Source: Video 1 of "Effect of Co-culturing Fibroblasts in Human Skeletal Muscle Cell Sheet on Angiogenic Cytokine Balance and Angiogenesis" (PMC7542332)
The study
The authors sort human skeletal muscle cells into myoblasts (HSMMs) and fibroblasts (HSMFs), mix them in known proportions in dense cultured layers, and examine cell migration, cytokine production and blood-vessel-cell network formation.

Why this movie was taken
To follow individual cells in a myoblast monolayer containing 2% fibroblasts. Fibroblasts carry CellTracker Green (green); nuclei of all cells are stained with Hoechst 33342 (shown grey-white). Left panel: an area labelled HSMFs-free; right panel: an area labelled HSMFs-surrounded. Some green is also visible in the left panel. Coloured dots and lines are an overlay from manual tracking of 100 myoblasts per area; the colours appear only to separate tracks. Images were taken every 1 h with a 20X objective, from 48 to 72 h of culture; the printed clock runs from 0 to 24 h. Some movie frames are repeats. No scale bar; analysed regions were 0.8 mm × 0.8 mm, but it is unsure whether each panel is exactly that.

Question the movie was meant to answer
How do myoblasts move in each of the two areas, and does their migration differ between them?

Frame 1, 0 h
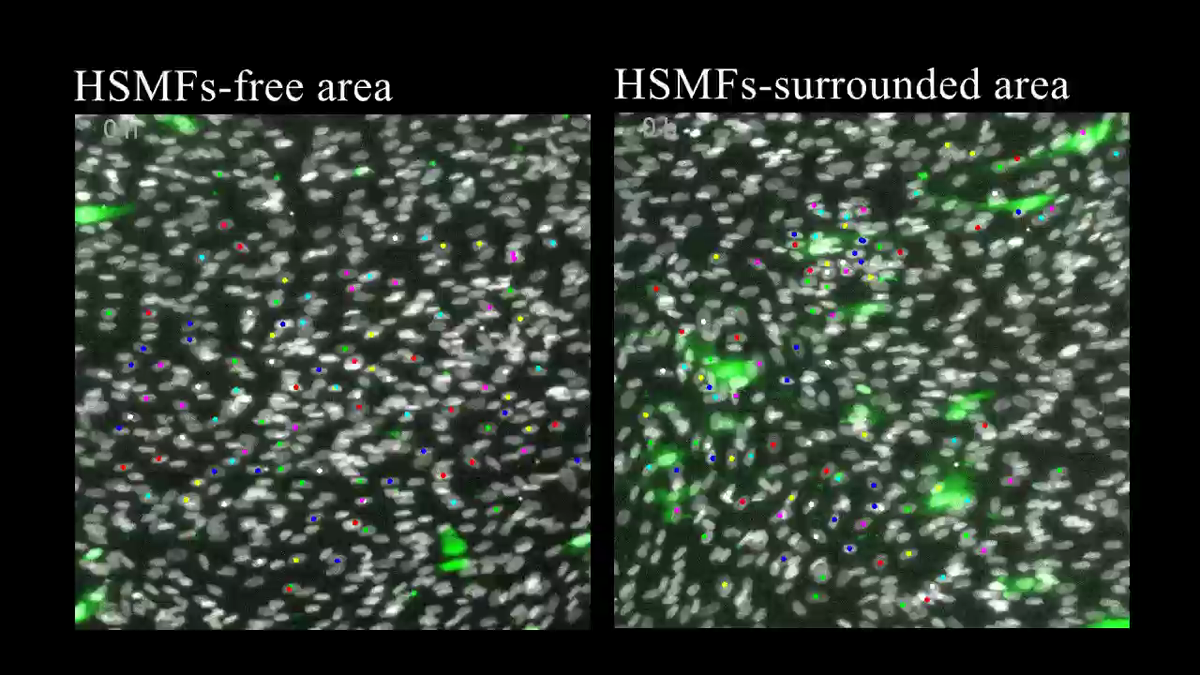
The system is a crowded sheet of human skeletal muscle cells two days after plating, in which myoblasts pack around a small minority of fibroblasts. Myoblasts are motile precursors that crawl by actin-driven protrusion and adhesion to matrix; in other dense cultures of spindle-shaped cells, crowding makes neighbours line up and slide along a shared axis. Fibroblasts typically deposit fibronectin and collagen, secrete growth factors and pull on their surroundings, so they could alter their neighbours' speed, direction or persistence. The tracking tests whether they do, although it cannot by itself separate chemical from mechanical influence.

At the start, Hoechst-stained nuclei are already dense in both areas, and some overlap, so cells probably lie partly over one another. Only fibroblasts carry CellTracker, so myoblast bodies are unseen and their nuclei stand in for cell position and axis. In the fibroblast-free area, most oval nuclei share one axis (order about 0.8, where 1 is perfect), loosening only along the lower margin, with a few labelled cells mainly near its edges. The surrounded area holds more fibroblasts, some spindle-shaped, others in irregular patches, and its nuclei are less ordered overall (about 0.64). That disorder is local: nuclei around the left-hand and lower fibroblasts vary most, while those in the upper part and right-hand interior are well aligned. It could reflect fibroblast influence or simply local packing. No track has lengthened yet, so migration is still unknown.

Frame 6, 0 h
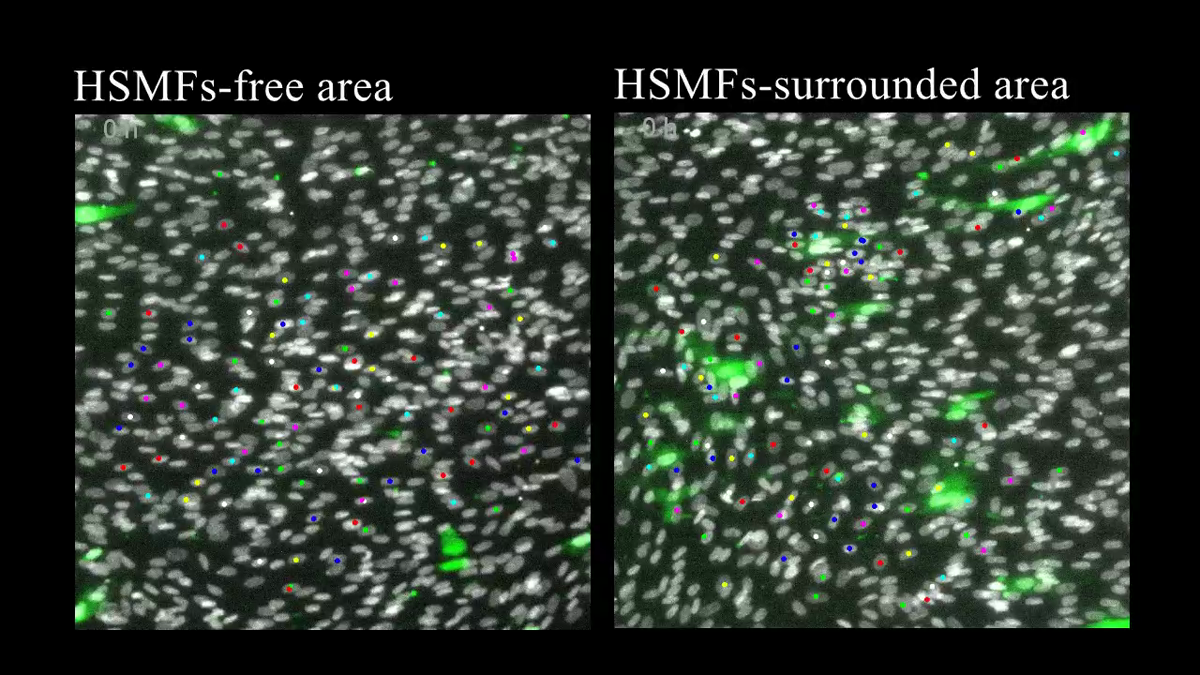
The cell sheet has not visibly changed: the clock still reads 0 h, and the nuclei, CellTracker-labelled fibroblasts and track starting points all keep their positions. These are repeats of one time point, so the stillness says nothing about whether the myoblasts are stationary, and the slightly crisper nuclei reflect image quality rather than chromatin change.

The starting points do show what the comparison can test. In the surrounded area, many tracked myoblasts lie right beside or between fibroblasts, close enough for contact, locally deposited matrix or traction to act on them. In the fibroblast-free area, most lie in the interior, away from the larger labelled cells. Secreted factors could still reach both groups through the shared medium, so a difference in migration would probably favour a short-range influence, though local packing could also contribute.

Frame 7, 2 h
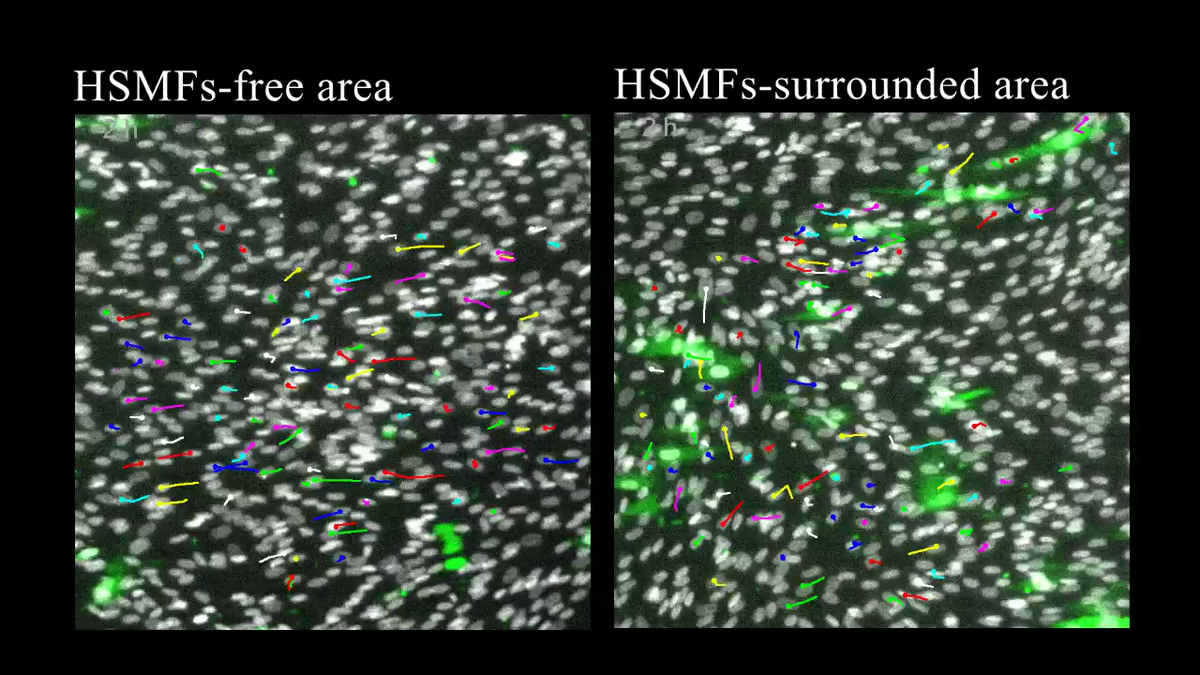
The myoblasts are crawling, so the packed sheet is mobile, and the areas already differ in how coherently they move. In the fibroblast-free area, most of the longer tracks run along the shared nuclear axis; many cells go the same way, but some slide the opposite way. Alignment seems to set an axis rather than a direction, as if cells glide between parallel neighbours. Speeds vary: some nuclei advance two or more nuclear lengths in 2 h, while others barely move.

In the surrounded area, movement is locally aligned but differs between patches. Myoblasts around the upper fibroblasts travel lengthwise past them, whereas several near the left-hand group move nearly at right angles to that, along differently oriented nuclei. Fibroblasts move too: one near the upper edge shifts and extends long processes, so any physical cues they provide probably shift as well. Guidance by fibroblast contact or matrix is possible, but pre-existing packing would explain this equally well. Slow and fast cells occur in both areas, so a speed difference is unproven.

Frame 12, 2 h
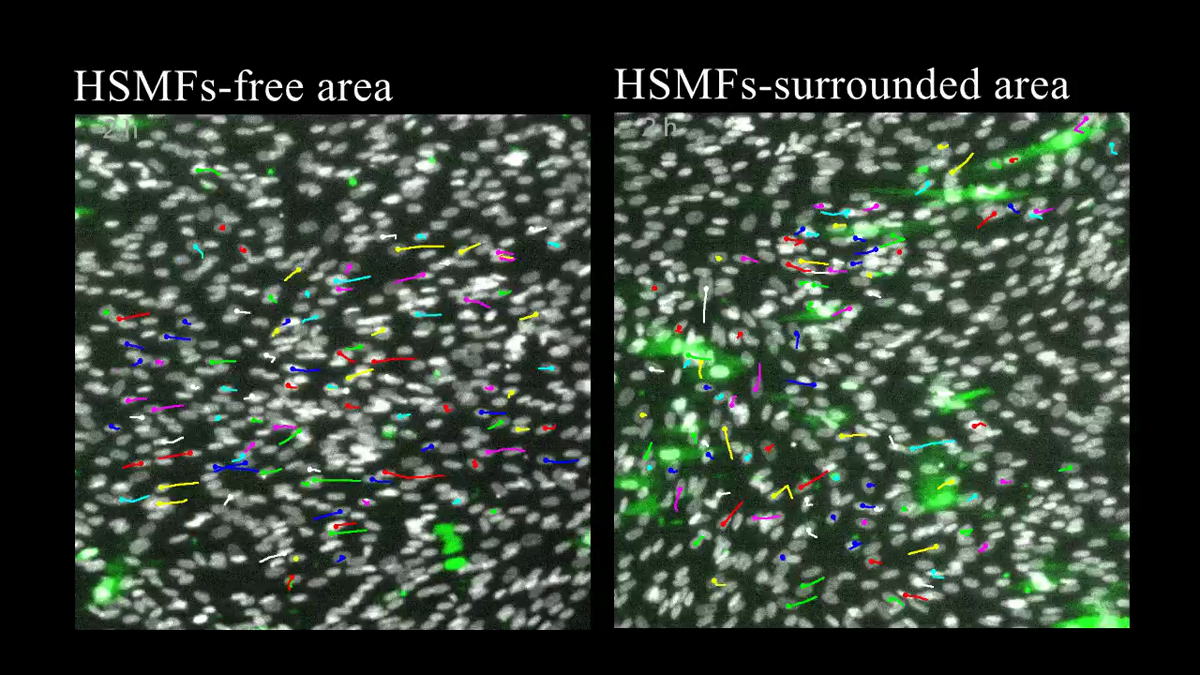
The sheet shows no new biology here: the clock still reads 2 h, and the myoblast nuclei, fibroblasts and tracks are unchanged. This is the same time point repeated, so it cannot be read as cells pausing.

The tracks do give a first hint of persistence, meaning how long a cell keeps its heading, which is separate from speed. Most long paths in the fibroblast-free area are nearly straight, so those myoblasts kept the same polarity over two hourly steps, probably helped by aligned neighbours that leave little room to turn. In the surrounded area, many paths are also straight, but one myoblast in the lower part and another beside the upper-edge fibroblast turned sharply. Contact with another cell or less ordered packing could redirect a cell like this. Two steps and a few turns are too little to show that fibroblasts reduce persistence.

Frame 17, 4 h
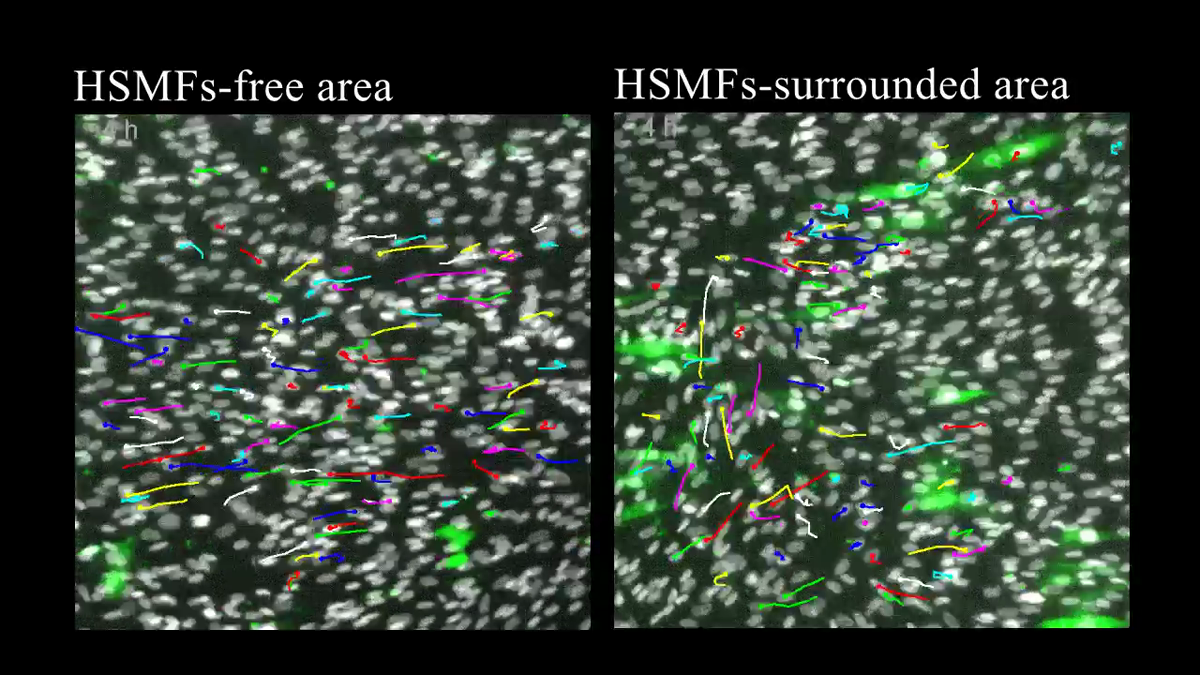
Between 2 and 4 h, the myoblasts keep crawling, and the contrast in persistence strengthens. In the fibroblast-free area, most long tracks simply lengthen along the shared axis, with neighbours still passing in opposite directions, so those cells have kept their polarity over several hourly steps. A few there stall or turn, so alignment does not fix every cell's heading.

In the surrounded area, more paths bend or reverse, although others stay straight. Beside the upper fibroblasts, one myoblast reverses and runs back the way it came, while two nearby neighbours speed up in opposite directions. Next to the left-hand group, cells still travel at right angles to these, so the local axes persist. The difference now shows in ground gained: among the tracks that can be followed individually, the median myoblast is about 1.1 nuclear lengths from its start in the fibroblast-free area and about 0.6 in the surrounded area. Less ordered neighbours could slow cells like this, with or without a fibroblast signal.

The upper fibroblasts appear to have slid along their long axes and shortened their processes, probably by detaching and contracting their trailing ends. The reversed myoblast ends up beside one of them, having moved in the same direction. Contact or traction could have turned it, but one case may be coincidence.

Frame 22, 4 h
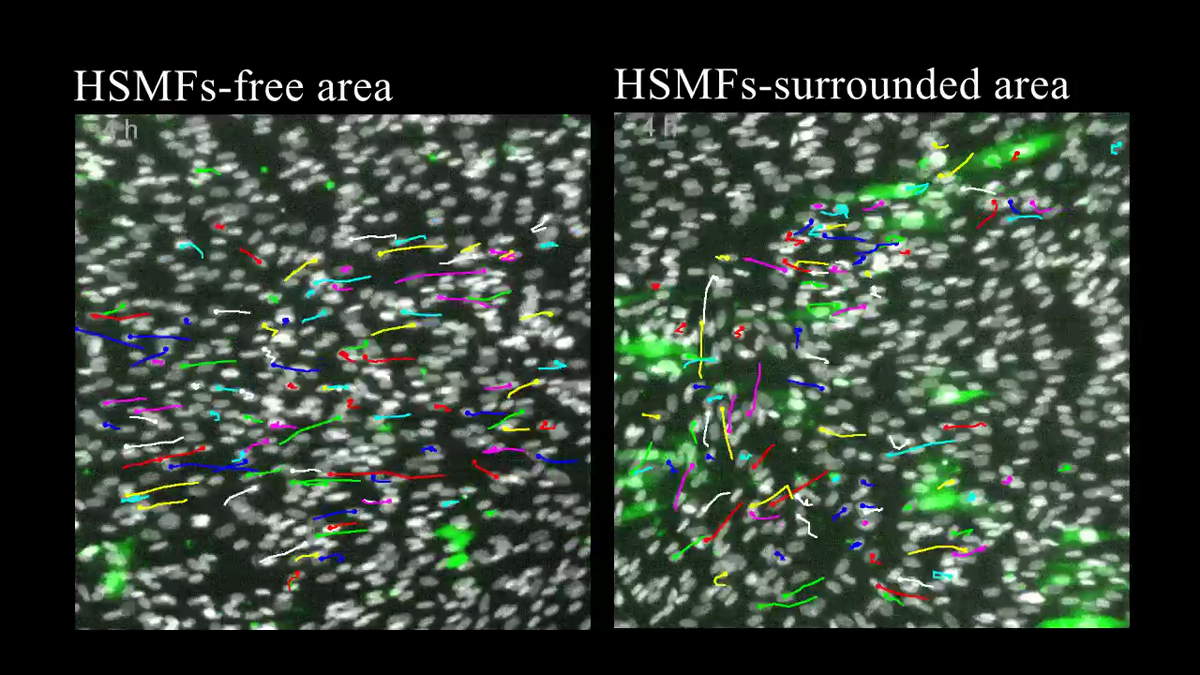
The sheet has not advanced: the clock still reads 4 h, and the nuclei, fibroblasts and tracks keep their positions, so this repeat says nothing about cells pausing.

The paths do separate how much a myoblast moves from how far it gets. Several beside the upper fibroblasts have folded or hooked paths that end near where they began, so these cells are motile but gain little ground, probably because their leading edge keeps re-forming in a new direction. The long, straight paths in the fibroblast-free area turn similar crawling into net travel. Very short tracks in both areas could instead be cells held by adhesion or crowding.

Within the surrounded area, the untracked right-hand interior, which has few fibroblasts, contains fairly well-aligned nuclei. Disorder is therefore local rather than spread across the area, which fits a short-range fibroblast influence but also pre-existing boundaries between aligned patches.

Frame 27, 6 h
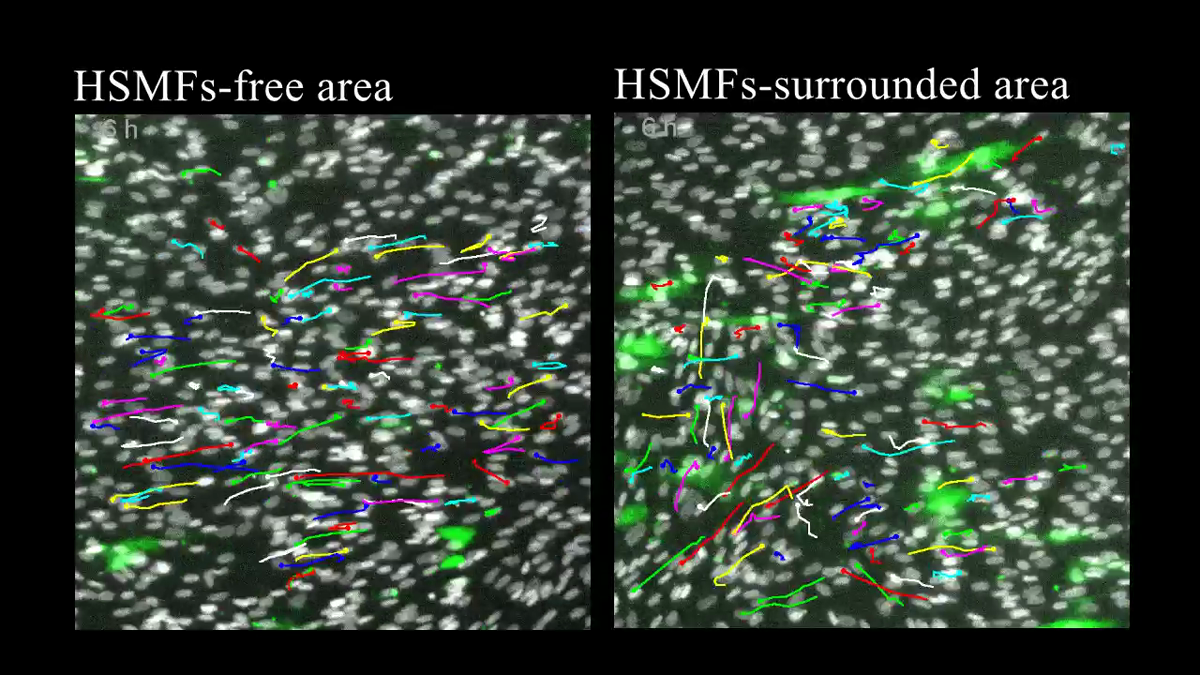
The myoblasts keep crawling, but persistence weakens in the fibroblast-free area, so the contrast is less clean than it looked at 4 h. Several cells there double back almost along their own paths, while others keep extending straight. Because these reversals stay on the shared nuclear axis, the aligned sheet probably constrains the line of travel while front and rear polarity can still swap.

In the surrounded area, the upper fibroblasts have stretched back into long, thin cells, so their earlier shortening was one phase of a crawl cycle. Above the left-hand group, a labelled spindle now lies across the older direction of travel. One myoblast that had been lingering runs along it, and another near its end turns through a right angle toward it. Several of the myoblasts moving at right angles to the upper group have nearly stalled. Contact guidance by the fibroblast fits, but the fibroblast and myoblasts could also be following the same local alignment.

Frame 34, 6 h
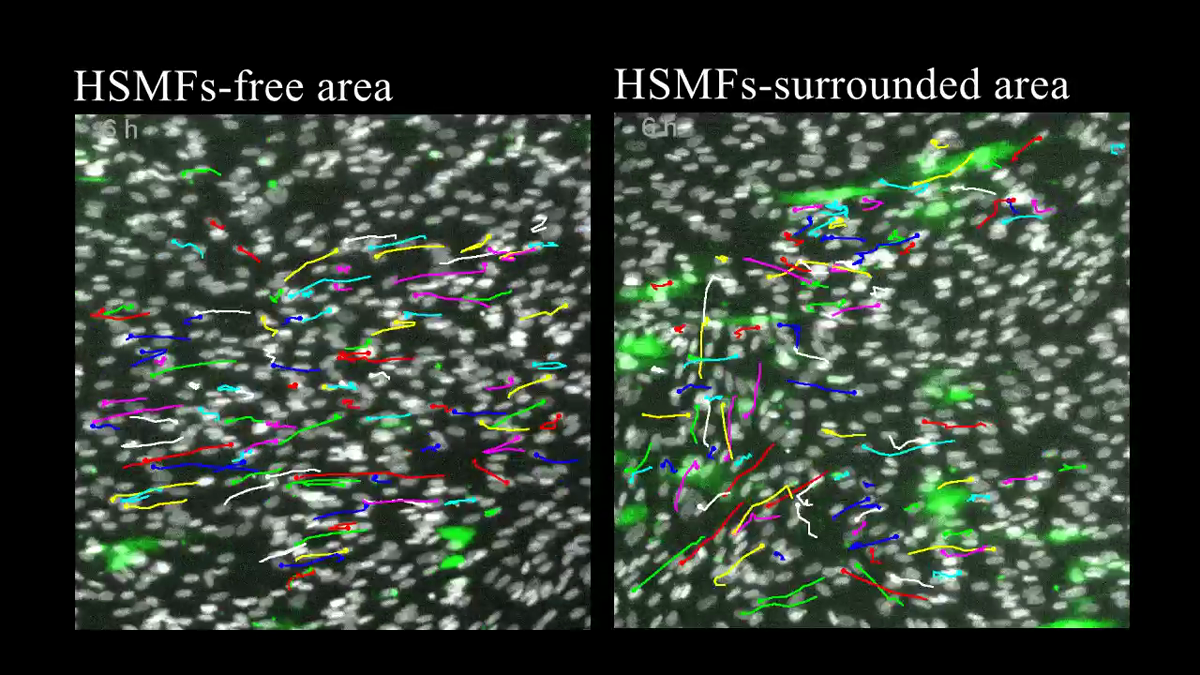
The sheet has not advanced: the clock still reads 6 h, and the myoblast nuclei, fibroblasts and tracks keep their positions, so this repeat says nothing about cells pausing.

The accumulated paths argue against a simple rule that nearby fibroblasts make myoblasts wander. In the surrounded area, several myoblasts in the lower left, not far from labelled cells, have long, nearly straight diagonal paths, while many just below the upper fibroblasts have short, folded ones. Three local axes now coexist there: roughly lengthwise, nearly perpendicular and diagonal. Some of the sharpest bends lie where these axes meet, including two right-angled paths between the perpendicular and lengthwise groups. Cells crossing between differently aligned patches probably have to repolarise as their neighbours' orientation changes. Fibroblasts might create such boundaries through traction or matrix, or simply sit near them; the fibroblast-free area, with one dominant axis, has fewer places to force such turns.

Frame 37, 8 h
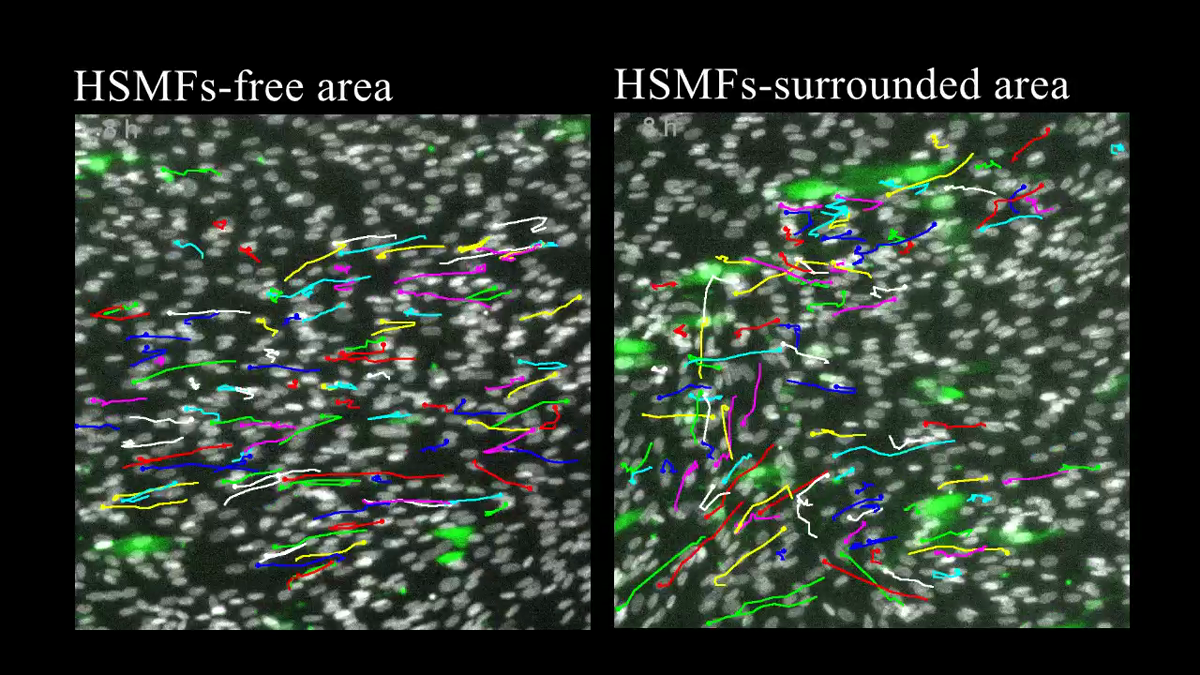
Around the upper fibroblasts, short-range co-movement gains support, but it is still not a uniform rule. Both large labelled cells shorten and shift the same way along the lengthwise axis, the left-hand one probably by pulling in its trailing end. Four myoblasts along their edge advance in that direction, one after bending out of a hooked path, whereas others slightly farther away run or reverse the opposite way. Contact, traction or shared crowding could couple them.

Above the left-hand group, the crosswise spindle has shortened away from the myoblast that ran beside it, yet that myoblast keeps going the other way and a neighbour below extends a long parallel path. Continuous fibroblast contact is therefore not needed to hold their heading; their own polarity, aligned neighbours or perhaps deposited matrix could. Higher up, another labelled cell advances inward from the left margin to the head of the perpendicular lane. The myoblasts moving perpendicular to them have mostly stayed stalled.

The fibroblast-free area is not closed to fibroblasts: one now lies in its upper left part and another at its upper right corner. Advances and reversals of tracked myoblasts there still mostly follow the shared axis, but one near the right margin swings nearly crosswise with no labelled cell beside it, so sharp turns do not require a fibroblast neighbour.

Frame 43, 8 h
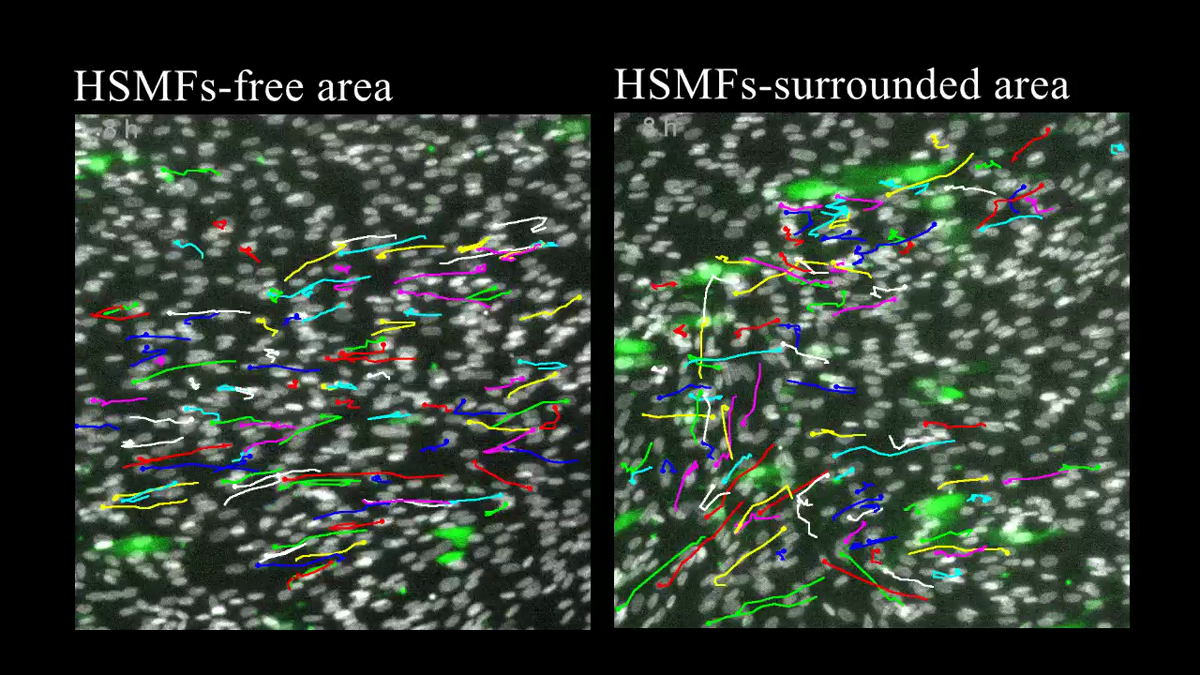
The sheet has not advanced: the clock still reads 8 h, and the myoblast nuclei, fibroblasts and tracks keep their positions, so this repeat says nothing about cells pausing.

The accumulated paths in the fibroblast-free area show that myoblasts can fail to gain ground without a labelled fibroblast beside them. In its interior, several cells have short, knotted tracks after 8 h, while neighbours only a few nuclear widths away have travelled far along the shared axis, and long tracks are especially common in the lower part. Alignment and medium are much the same for these neighbours, so the difference probably lies in each cell's own state or immediate contacts, such as stronger adhesion, unstable polarity or being hemmed in or overlain. Differentiation toward fusion could also slow some myoblasts, but nuclei alone cannot show it. Short, folded paths near fibroblasts therefore cannot be blamed on fibroblasts by themselves; the comparison depends on whether they are more frequent there.

